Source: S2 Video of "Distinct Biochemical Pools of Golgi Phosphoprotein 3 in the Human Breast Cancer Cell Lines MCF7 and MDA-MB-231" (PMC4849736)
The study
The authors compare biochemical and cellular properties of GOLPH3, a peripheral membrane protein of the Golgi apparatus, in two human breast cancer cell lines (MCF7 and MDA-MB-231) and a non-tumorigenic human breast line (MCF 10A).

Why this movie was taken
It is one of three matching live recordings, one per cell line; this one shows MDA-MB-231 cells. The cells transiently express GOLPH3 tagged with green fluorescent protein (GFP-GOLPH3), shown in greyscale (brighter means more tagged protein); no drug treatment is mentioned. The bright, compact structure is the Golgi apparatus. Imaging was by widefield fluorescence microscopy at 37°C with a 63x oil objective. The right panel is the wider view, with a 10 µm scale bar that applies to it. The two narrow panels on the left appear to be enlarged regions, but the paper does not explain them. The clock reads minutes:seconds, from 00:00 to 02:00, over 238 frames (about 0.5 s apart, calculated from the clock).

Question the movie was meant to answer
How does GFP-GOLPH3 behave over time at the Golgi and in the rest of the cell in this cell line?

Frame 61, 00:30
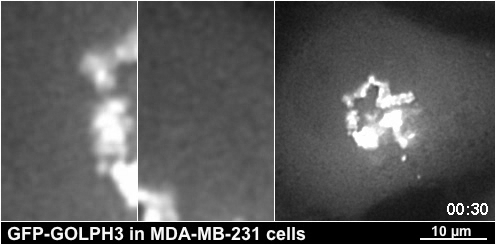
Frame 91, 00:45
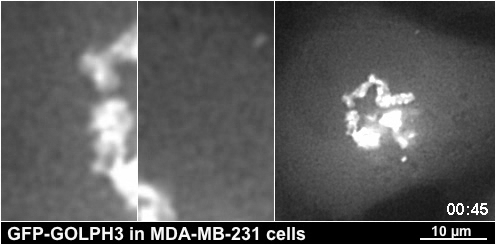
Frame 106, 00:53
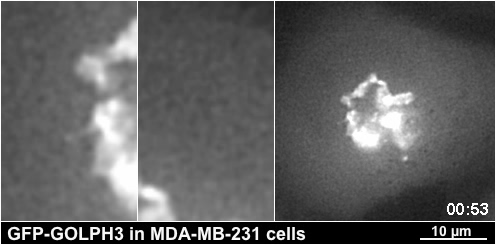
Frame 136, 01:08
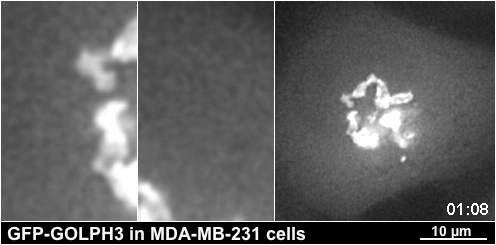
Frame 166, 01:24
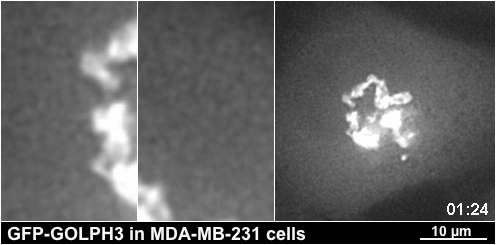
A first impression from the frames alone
The Golgi tubule appears to fade along its length rather than shorten steadily. Seen: the process is sharp at 00:51. At 00:53 and 00:55 it still reaches about as far but is dimmer. At 00:58 a faint trace still occupies much of its path, and by 01:01 only vague haze is left. Simple retraction should bring a bright tip back toward the lobe, and no such returning tip is obvious. This weakens the earlier note's preference for retraction. Inference: GOLPH3 may leave a tubule that is still there, for example if PI4P is depleted along it, so the marker would under-report tubules and carriers. Established in other work: GOLPH3 docks through PI4P, and PI4P can be consumed by Sac1. The tubule tilting out of focus is a strong rival, especially given the focal blur at 00:53; diameter thinning is another.

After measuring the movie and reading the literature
Golgi thread shortens and dims amid focus drift
A short thread labelled with the Golgi protein GOLPH3 seemed to fade at full length, but measured frame by frame its visible part both shortened and dimmed while the focus was drifting, so this single event gives no evidence that the protein left a thread that stayed in place.

What cannot be tested comes first: with one marker in one plane, the movie cannot show whether membrane remains after GOLPH3 signal is lost. Everything below concerns one process in one cell.

The process is real. It leaves the thick lobe at about frame 95, is longest at frames 99-103, about 1.7 µm, and is a stub or gone by about 124.

It does not simply fade at full length. Its outer third is lost between frames 103 and 104 while the middle is unchanged and the base loses about a quarter. The middle goes over frames 112-124 and the base last. Fitted length falls from 34 to 13.5 pixels, with a partial re-extension at 110-112. A bright end lies nearer the lobe at 104-106 and 110; stills seven frames apart missed it.

I re-analysed this event in 24 ways. Fixed-length fading fitted worse than shortening in 24 of 24, sometimes narrowly. Shortening plus dimming beat any fixed-shape fade in 23 of 24. Pure shortening at constant brightness did so in only 13 of 24, and after frame 104 the two were nearly tied. So the first reader was right that dimming occurs and that retraction alone is not enough, but wrong that the reach stays the same.

Focus moved at the same time. Golgi sharpness fell by about a quarter by frames 104-109 and recovered as the process dimmed (r=-0.77, one autocorrelated event). Focus alone is unlikely: at later moments with similar lobe-edge sharpness, only a stub or nothing is visible. In the MCF7 movie, one attached tubule dims at its base and recovers beside a blurring spot, although global sharpness there did not fall. Fission is possible: one single-frame spot lies beyond the old tip at frame 105, but similar peaks occur elsewhere.

The paper counts elongating tubules, about one per three minutes in this line, and reports a 3.7 s exchange half-time, fast enough for dissociation. I found nothing in it on how tubules end. GOLPH3 on Golgi tubules is established according to the review I opened, and PI4P waves at the trans-Golgi are known.

Conclusion: the apparent full-length fade comes mainly from sparse sampling of a process whose visible part shortens and dims during a focus change. Retraction with focus drift is the simplest reading, inferred rather than shown. GOLPH3 leaving a persisting tubule is not excluded but has no specific support. A membrane marker with fast z-stacks would decide.

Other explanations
1. Tilt or focus alone, about 20%. For: coincident focus excursion (r=-0.77), angle change at 112. Against: no long process at three later focus dips (138-143, 159-163, 209-216).
2. Fission of the outer end at 103-104, about 10%. For: outer part lost in about 1.5 s; a spot detector, which finds the tip at 100-103 (7.2-8.4), gives one spot above the blank maximum (6.84) at frame 105, about 1 µm beyond the old tip (7.62). Against: not seen at 104 or 106 (5.0, 5.1), and similar single-frame peaks occur elsewhere at 97, 110 and 115.
3. GOLPH3 leaves a persisting tubule (PI4P loss), about 5%. For: FRAP half-time 3.7 s in MDA-MB-231 makes it fast enough; a fixed-shape fade is not rejected after frame 104. Against: nothing specific for it, outer-end-first loss, focus confound.
4. Thinning, about 3%: unresolved. Remaining 2%: other. Noise alone: rejected (fixed root, consecutive frames, several blank s.d.).

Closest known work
Nearest opened: PMC4849736 (source): same protein and movie, counts GOLPH3 tubules and measures exchange, and cites ref 28 for GFP-GOLPH3 tubules that detach in NRK cells; it does not analyse how tubules end. PMC4414131 (opened): review citing Snyder 2006, GMx33 (GOLPH3) sorts within tubules exiting the Golgi; the primary paper was not found in the searches and not read. PMC10664280 (opened): PI4P/OSBP waves at the TGN; changing PI4P-probe signal, not GOLPH3 leaving a tubule. PMC5665954 (opened): RAB6 carrier fission needs KIF20A and myosin II; different marker. PMC4213061: seen in search only. What is left as new: only a measured length and brightness course for one tubule, which is not a new phenomenon. I found no paper reporting GOLPH3 leaving a persisting tubule, and this movie does not show it.

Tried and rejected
Straight-line kymograph, replaced by angle-searched profiles because the angle changes at 112. Isolated punctum as focus reference: changes brightness on its own. Normalising to the lobe: saturated. My earlier claim that constant-brightness retraction clearly beats fading: withdrawn after the sensitivity test (13 of 24). Focus as sole cause: not sufficient at other dips. Whole-Golgi sharpness as focus proxy in S3: does not follow the dimming there.

